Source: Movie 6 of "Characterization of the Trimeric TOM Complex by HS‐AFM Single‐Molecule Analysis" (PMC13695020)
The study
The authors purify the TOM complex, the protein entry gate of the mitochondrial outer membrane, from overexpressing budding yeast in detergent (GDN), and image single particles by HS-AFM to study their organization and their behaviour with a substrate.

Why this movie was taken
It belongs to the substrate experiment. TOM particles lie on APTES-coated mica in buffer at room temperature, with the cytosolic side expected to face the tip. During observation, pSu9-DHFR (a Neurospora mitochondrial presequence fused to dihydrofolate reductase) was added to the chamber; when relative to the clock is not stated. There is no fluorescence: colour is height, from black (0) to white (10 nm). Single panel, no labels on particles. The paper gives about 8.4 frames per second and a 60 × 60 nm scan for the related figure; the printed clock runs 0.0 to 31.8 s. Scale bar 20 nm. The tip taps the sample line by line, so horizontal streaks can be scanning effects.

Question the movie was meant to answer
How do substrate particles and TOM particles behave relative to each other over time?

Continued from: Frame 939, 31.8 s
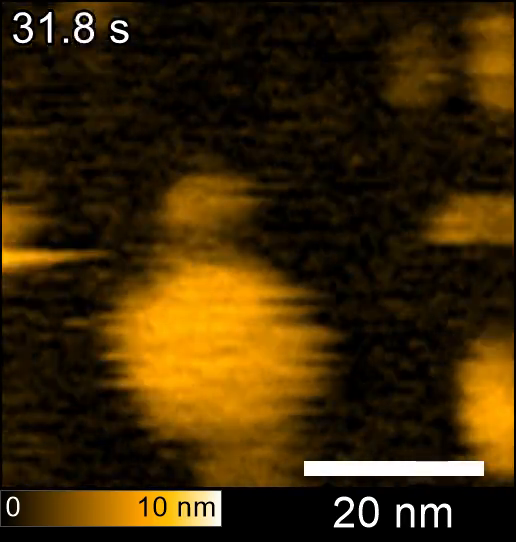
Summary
TOM admits precursors into mitochondria: receptors recognise the presequence and pass it to the Tom40 channel. Here the purified complex lies on mica without TIM23, membrane potential or import motor, so encounter and release can be seen, but not complete import. Identities are inferred from size.

At 0.0 s one large particle, presumably TOM, lies apart from low material. From 1.5 s small particles, plausibly pSu9-DHFR, repeatedly meet its rim, one of them from 2.3 to 2.8 s. Another lingered from 10.3 to 11.9 s, and its apparent release is supported by clear mica at 12.5 s. TOM was distorted at 15.6 s, bore a low lobe by 18.9 s, was three-cornered at 21.7 s and became rounder again by 25.8 s. Up to three visitors at once crowded one side at 22.8–25.3 s. An upper visitor touched TOM from 26.2 s, parted at 27.6 s, stayed from 27.7 to 31.0 s, separated at 31.1 s and met TOM again at 31.5 s. TOM kept its bulk throughout, although tip changes blur its height record.

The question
The movie answers it partly. Small particles approach TOM, touch its rim for between one scan (about 0.1 s) and about 3.3 s, part and sometimes return. The clearest stretches are 10.0–12.5 s and 26.0–31.8 s. Others touch neighbouring large particles or rest on bare mica for about 2–3 s (10.3–12.7 s, 18.6–20.7 s and 25.8–28.9 s), as long as most rim contacts, so dwell time is not proof of presequence recognition. Low mobile particles 3–4 nm high also pass near TOM in the paper's Movie 1 (0.9–2.0 s), whose title mentions no substrate, so not every small particle need be substrate. The movie does not show specific binding, entry into Tom40 or import. Without labels, a marked addition time or a no-presequence control, particle identity and continuity between scans stay uncertain.

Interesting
1. Visible visitors stay at TOM's rim, none clearly on its crest, although the cytosolic face should point upward. In Neurospora TOM, Tom20's receptor domain lies over or beside the pores [PMC10450662], so recognition might be expected above the barrels. Flexible receptors could reach sideways, or detergent and mica could hold visitors there; a visitor on top might be swept off or hidden. Confidence in the pattern: moderate; in binding: low. Test: compare dwell times at TOM and on bare mica, using DHFR without a presequence and TOM lacking Tom20 or the Tom22 cytosolic domain.

2. A low lobe on TOM's lower side, present as a low sector from about 18.3 s and distinct (about 10 nm wide, 4 nm high) from 25.4 s to the end, outlasts every visitor. It could be firmly held substrate, a flexible subunit or detergent. Movie 1 also shows low lobes on TOM (5.5, 6.1 and 13.1 s), so one can probably form without substrate. Confidence in persistence: moderate to high; in identity: low. Test: image TOM before substrate addition, and tag substrate or Tom70.

3. TOM's outline becomes three-cornered, then rounds without visible loss (20.3–25.8 s). Its footprint resembles that of the particle called trimeric in Movie 1, but that one opens into separate bodies nearly as tall as itself, and nothing comparable happens here. The crest is lower after 20 s (about 7 nm, smoothed) than before 15 s (8–9 nm). The complex may flex or rock, or subunits may rearrange. Confidence: low to moderate, because of tip effects. Test: vary tapping force, and compare crosslinked with untreated TOM.

